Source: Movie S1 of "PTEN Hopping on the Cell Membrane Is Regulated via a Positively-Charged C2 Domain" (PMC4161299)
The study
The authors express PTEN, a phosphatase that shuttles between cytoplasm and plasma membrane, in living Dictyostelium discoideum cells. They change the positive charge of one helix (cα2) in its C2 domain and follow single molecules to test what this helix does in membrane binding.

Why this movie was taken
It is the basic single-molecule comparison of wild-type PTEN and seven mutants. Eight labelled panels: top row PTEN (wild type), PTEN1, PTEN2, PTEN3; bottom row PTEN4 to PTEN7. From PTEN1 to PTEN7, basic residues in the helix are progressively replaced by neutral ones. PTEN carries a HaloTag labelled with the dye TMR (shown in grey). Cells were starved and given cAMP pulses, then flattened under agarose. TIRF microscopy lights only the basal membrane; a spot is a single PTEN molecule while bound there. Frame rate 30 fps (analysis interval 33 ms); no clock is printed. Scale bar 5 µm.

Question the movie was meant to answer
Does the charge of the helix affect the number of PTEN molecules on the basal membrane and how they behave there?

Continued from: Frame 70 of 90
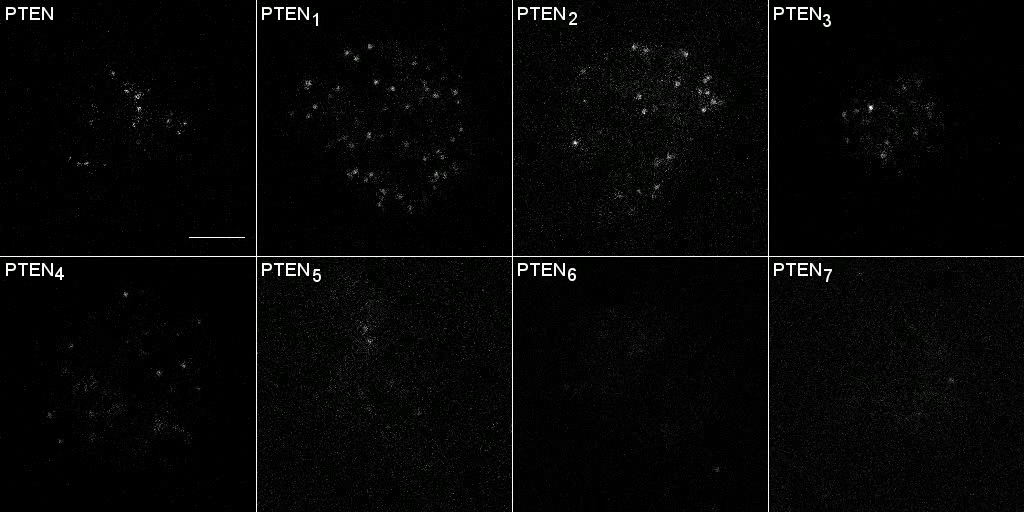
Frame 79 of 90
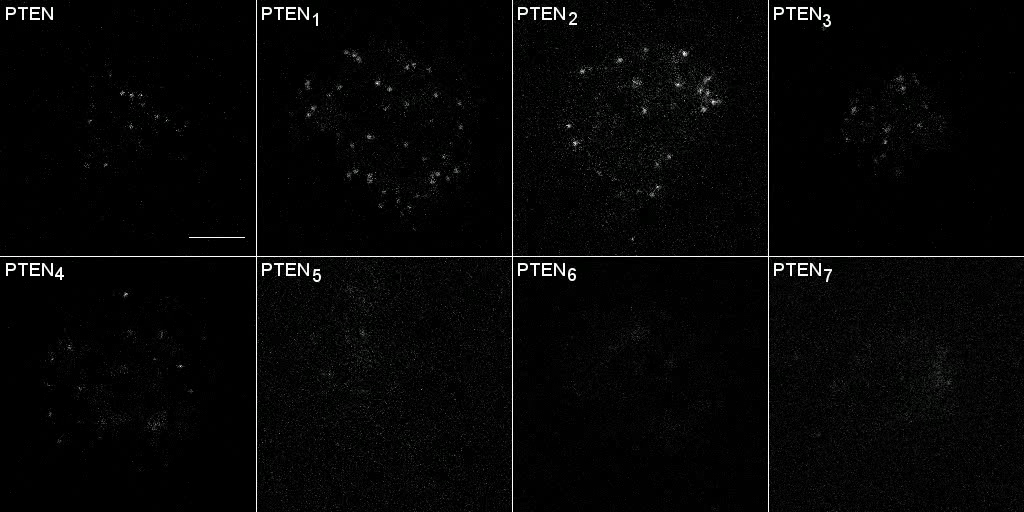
PTEN3 loses its brightest molecule, a reminder that even firmly docked PTEN is only temporarily held: it had been at that site since frame 3, about 2.4 s, and vanishes in a single step after frame 74, through release or bleaching, as expected of one fluorophore. PTEN3's other long-held bright molecule is gone by frame 76, while molecules elsewhere in the cell keep occupancy up. PTEN2 captures a molecule beside its long-held isolated one at frame 76, and both stay nearly fixed through frame 79, about 100 ms. One of its interior pair leaves after frame 70 while the other remains. Partial neutralization thus leaves capture and retention working. PTEN4's outermost marginal molecule also persists throughout, PTEN1 stays well filled, and wild-type PTEN's main group thins somewhat.

PTEN6 shows no clear docking in the cell. PTEN7's recurrent site is weaker against local haze but still detectable, and the new spot that appears at frame 76 lies about 2 µm outside the cell, so it probably is not docked PTEN. One of PTEN5's pair keeps its site from frame 70 to 79, weak only at 79, while its neighbour comes and goes, so a sustained PTEN5 stay of some 300 ms is likely, although autofluorescence is not excluded.

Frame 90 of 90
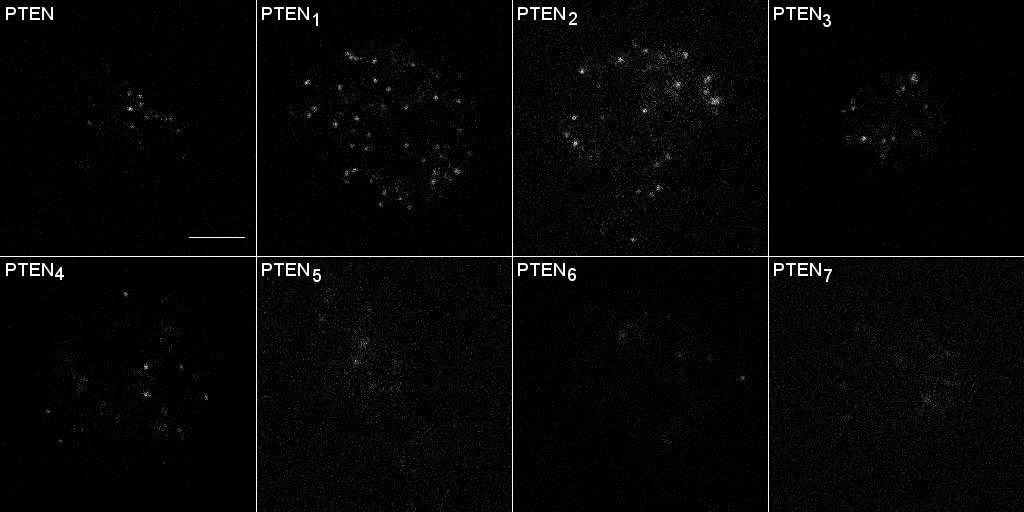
PTEN occupancy has run down in two of the best-filled cells by the end, while exchange continues and the most neutralized helices still dock little. Wild-type PTEN averages about 11 molecules now against about 20 in the first 300 ms, and PTEN1 about 38 against 55; their haze fades too, so bleaching of the labelled pool probably contributes. PTEN2 and PTEN4 change little. PTEN3 dims around frames 83 to 85 and then recovers, with two bright molecules docked at frame 90.

Half of PTEN2's starting molecules, including its isolated marginal one, and about a third of PTEN1's have stayed for the full 3 s, against two of fifteen for wild type and none for PTEN4. PTEN4 holds the outermost molecule it gained midway and adds an interior pair by frame 90.

PTEN6's fixed spot from frame 82 lies over 2 µm outside the cell, so it is stray fluorescence. PTEN7's recurrent site sharpens again at frame 81; a different spot appears at frame 90. PTEN5's molecule keeps its site to frame 83, and signal returns there at 86.

Overall, PTEN1 to PTEN3 bind much like wild type, PTEN4 lands often but briefly, and PTEN6 and PTEN7 rarely land at all. One cell each leaves expression and labelling open.

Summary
PTEN shuttles between cytoplasm and plasma membrane and acts on PIP3 only while docked. Docking combines several weak lipid contacts, including the basic helix cα2. A bound molecule appears as a spot, while freely diffusing PTEN blurs.

Over about 3 s, wild-type PTEN and PTEN1 to PTEN3 exchanged molecules without emptying their membranes, and many molecules stayed nearly fixed for 1 s or more. Wild type fell from about 20 to 11 molecules and PTEN1 from about 55 to 38, with fading haze, so bleaching probably contributes; in fixed Dictyostelium cells TMR on PTEN bleached at about 0.1 per second in another study (PMC3542079). PTEN2 and PTEN4 changed little. PTEN4 kept landing but usually left quickly, apart from a few marginal molecules.

PTEN5 to PTEN7 usually showed no more than a few spots, and several of the spots in the PTEN6 and PTEN7 panels lay outside the cell. Some molecules still stayed: PTEN5 for about 430 ms from frame 1 and again from frame 68, PTEN6 for about 370 ms (frames 26 to 36), PTEN7 for about 330 ms (41 to 50). One PTEN7 site was lit throughout. Other lipid contacts can probably hold PTEN after capture.

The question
Number: yes, in these cells. Per basal area over the movie, wild type and PTEN1 to PTEN3 are alike (about 0.14 to 0.20 molecules per µm²), PTEN4 falls to about 0.05, and PTEN5 to PTEN7 to roughly 0.04 or less. PTEN1's larger count is mostly its larger cell, about 2.4 times the wild-type area. So the effect looks like a drop beginning at PTEN4 more than an even decline.

Behaviour: partly. New PTEN4 molecules arrive at about the wild-type rate per area (about 0.2 per µm² per second), but roughly 60% last two frames or fewer and only about 6% reach 330 ms, against 20% and 40% for wild type. PTEN4's low occupancy therefore comes mainly from short stays. PTEN6 and PTEN7 also arrive about 4 to 14 times less often; their stays are too few to compare firmly, and PTEN5 is limited by haze. A short stay may be a hop: in the companion movie one PTEN4 molecule jumps up to micrometres between images while another stays nearly fixed, so some new arrivals here could be re-landings. Expression, labelling, bleaching and one cell per form limit this, and differing display contrast makes counts approximate.

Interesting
1. Half of PTEN2's starting molecules hold their sites in every frame for 3 s, more than wild type (two of fifteen). This could mean very long stays or dye fixed at the glass or cell. The persistence is clear, its cause is not. Image unlabelled and fixed cells, and co-image a PI(4,5)P2 marker.

2. PTEN4 may hop, so that its frequent landings are partly the same molecules returning nearby. Landings within 0.5 to 2 µm just after a loss exceeded those at other delays only slightly here, so confidence is low. Track at lower labelling density and faster frame rate, and test whether the excess vanishes in other mutants.

3. Molecules are unevenly spread, with patches near margins in PTEN1 and a group along one side in wild type. This could reflect local lipid differences or cell polarity, but uneven adhesion could also produce it. I am fairly sure of the pattern, not the cause. Co-image PIP3 and a general membrane marker.

